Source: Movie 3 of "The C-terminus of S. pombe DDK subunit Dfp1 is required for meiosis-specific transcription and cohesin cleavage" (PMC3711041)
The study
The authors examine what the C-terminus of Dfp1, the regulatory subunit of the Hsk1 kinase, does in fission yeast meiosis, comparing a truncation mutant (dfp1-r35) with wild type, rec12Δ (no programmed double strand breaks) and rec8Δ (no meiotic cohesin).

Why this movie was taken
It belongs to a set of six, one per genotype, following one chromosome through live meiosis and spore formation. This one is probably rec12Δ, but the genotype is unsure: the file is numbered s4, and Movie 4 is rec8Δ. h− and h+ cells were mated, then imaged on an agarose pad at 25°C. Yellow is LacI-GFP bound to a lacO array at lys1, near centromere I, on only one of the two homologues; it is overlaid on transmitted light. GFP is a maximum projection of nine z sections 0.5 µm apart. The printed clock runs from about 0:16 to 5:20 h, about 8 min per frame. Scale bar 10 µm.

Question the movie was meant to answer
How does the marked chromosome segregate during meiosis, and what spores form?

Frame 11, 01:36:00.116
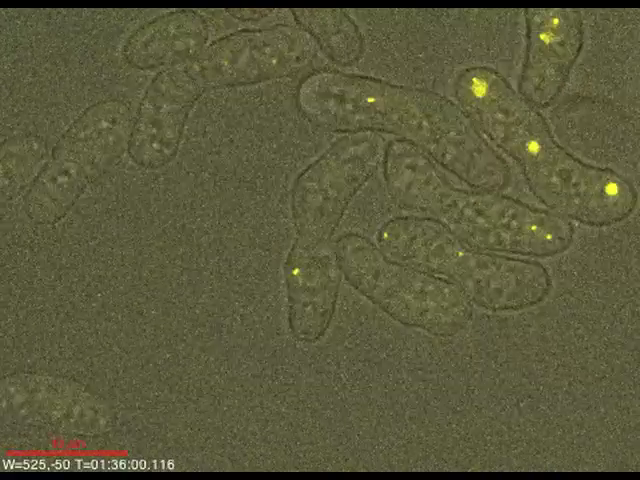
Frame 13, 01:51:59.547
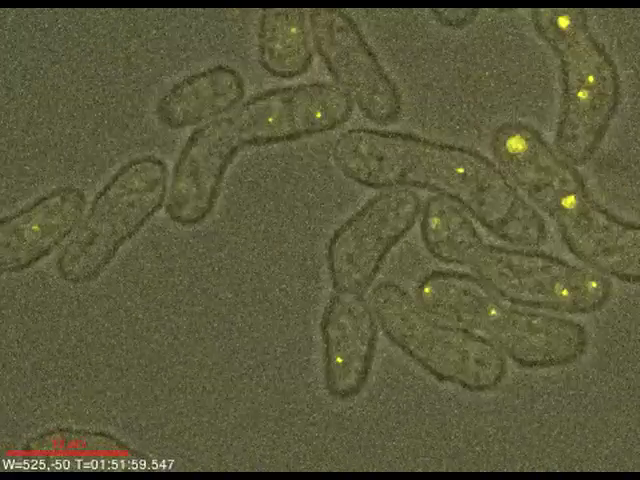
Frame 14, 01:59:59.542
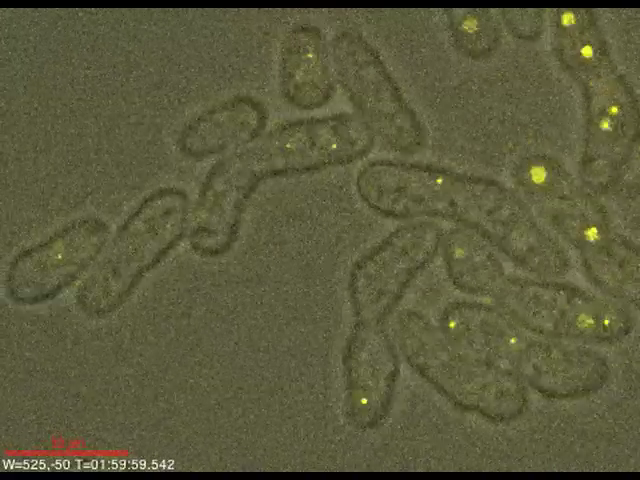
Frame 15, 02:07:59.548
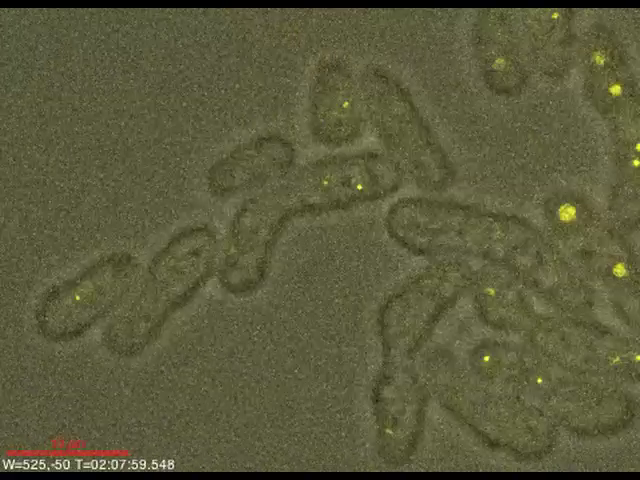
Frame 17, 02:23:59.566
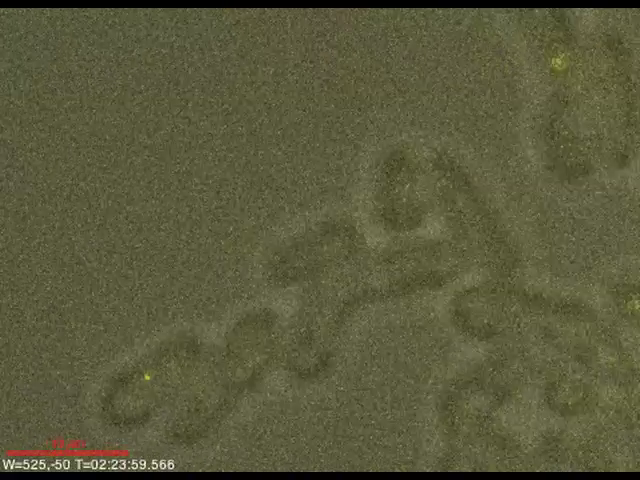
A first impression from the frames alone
Possible incomplete meiosis II: sisters never part by more than about 3 µm and the other nucleus never clearly becomes two. Seen: this pair reached only about 2.9 µm, against 5.4 µm and about 6.4 µm in two neighbours, then stayed near 1.5 to 1.9 µm for hours with its axis turning, ending at about 0.9 µm. The opposite tip kept one diffuse patch; a candidate second patch at 2:00 did not persist. Inference: the notes treat these as four drifting nuclei, but loci this close could sit in one nucleus after a short or failed second division, or after cohesin loss without nuclear splitting. Rotation as a pair would suit a shared nucleus. A division along depth, or the peak being missed between frames, remains possible.

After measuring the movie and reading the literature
Short chromosome separation, in a mutant with two-spore asci
In one of three measured yeast zygotes the two marked sister chromosomes part by less than in its two neighbours and then stay close, but one of those neighbours also ends with a close pair after parting widely, so the closeness does not show that the second meiotic division failed, and the paper already describes two-spored cells with both copies in one spore for this mutant.

The cells are fission yeast zygotes with one chromosome I marked near its centromere, so one dot becomes two when sisters part at the second meiotic division. The test that would settle the claim, a nuclear envelope marker or the z stack, cannot be run here, so whether the two dots share a nucleus is untested. The genotype note was unsure; the rec12Δ row of Fig. 5A shows this same cluster (visual match), so the movie is rec12Δ.

The observation holds in 1 of 3 zygotes measured. In the middle one a dot splits at frame 11 (1.36 µm), reaches 2.81 µm at frame 12, shrinks to 1.48 µm by frame 14, stays at 1.4-1.9 µm in frames 22-38 and ends at 0.91 µm, its axis turning. The two neighbours reach 6.35 and 5.41 µm. Two pairs in the probable wild-type movie reach about 5.5 µm.

The interpretation is weaker. Late closeness is not decisive: the upper-left zygote parted by 5.4 µm and then sat at 1.5-2.3 µm, with both dots inside one spore-like outline where both can be seen (frames 33, 34, 37, by eye). Against me, this return happened in only 1 of 4 widely parting pairs; the lower zygote and both wild-type pairs stayed 2.7 µm or more apart. Pair rotation does not exclude two adjacent nuclei (inference). The dotless half does hold one main patch, but the same measurement finds no clear patch in the dotless ends of both neighbours, so it cannot count nuclei. What remains is the low peak. One wild-type pair went 0.85, 5.5, 4.0 µm in successive frames, so a brief maximum could be partly missed at 8-minute sampling, though a fall to 2.8 µm would be quick. No spore outline is resolved in the middle zygote, so its final class is unknown.

The paper already covers the ground. Table S6 class C, two divisions, two spores and two dots in one spore, is 29.79% of 47 rec12Δ cells against 2.56% of wild type. The text describes one spore forming around two nuclear bodies, though it cites the letter and percentage of the four-spore class. It also reports reduced second-division efficiency in rec12Δ, citing Davis and Smith 2003, which I could not open.

I commit to a second division with a small measured spread whose products stay close, about 55%; a truly failed split leaving one nucleus, about 35%. The fresh idea, a single-nucleus dyad after a short anaphase II, is not excluded but rests on one cell. A nuclear envelope marker with one-minute three-dimensional sampling would decide it.

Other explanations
1. Short or failed anaphase II with both sisters in one undivided nucleus (the reader's reading), about 35%. For: peak 2.81 µm against 5.4-6.4 in 2 of 2 neighbours and about 5.5 in 2 of 2 wild-type pairs; the other 3 widely parting pairs stay 2.7 µm or more apart late; pair rotation; one main dotless patch; reduced MII efficiency in rec12Δ in the paper's text. Against: late closeness also follows a full separation in 1 neighbour; the patch count fails its positive control; no envelope marker.
2. Loss of sister cohesion without a second division, about 5%. For: late spacing fits. Against: the split is abrupt, in the same frames as the neighbours' anaphase II, and widens then shrinks.
3. Projection or missing depth as the only cause, about 4%. For: 2D distance. Against: short through f11-14 and later while turning in plane; nine z sections span only about 4 µm (background note). A z stack test could not be run.
4. Noise, drift or compression making the pair itself, under 1%. Both dots are 80-110 above background in most frames.

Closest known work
Nearest, opened: PMC3711041 (the source). Same cells, same dyad class, reduced MII efficiency in rec12Δ. What is left as new is only a distance-time course for 3 rec12Δ zygotes, 1 with a short peak.
PMC3846778 (passages opened): rec12Δ tetrads and ascus wall breakdown; nothing on MII separation in the passages read.
PMC4909299 and PMC8061696: abstracts or openings seen in search only; meiosis I segregation.
Davis and Smith 2003: cited by the source for rec12Δ dyads and reduced MII; PMC1462444, an id recalled from memory, was not in the open collection, so not read.
Sharif et al. 2002, Rec12 requirement in meiosis II: recalled from memory, not found; a lead only.

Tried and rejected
Counting nuclei from the dotless-tip GFP haze: failed its positive control in 2 of 2 widely parting zygotes. Spore outlines of the middle zygote in the blue (transmitted) channel: none resolved. rec8Δ tracking not taken further. Faint third specks in f24, 33, 35, 36: near compression level, not treated as loci. Upper-left dots in f31-39 were not reliably paired automatically; seen by eye only. WT lower f10 distance (5.72) has one dot placed by eye and is not relied on.

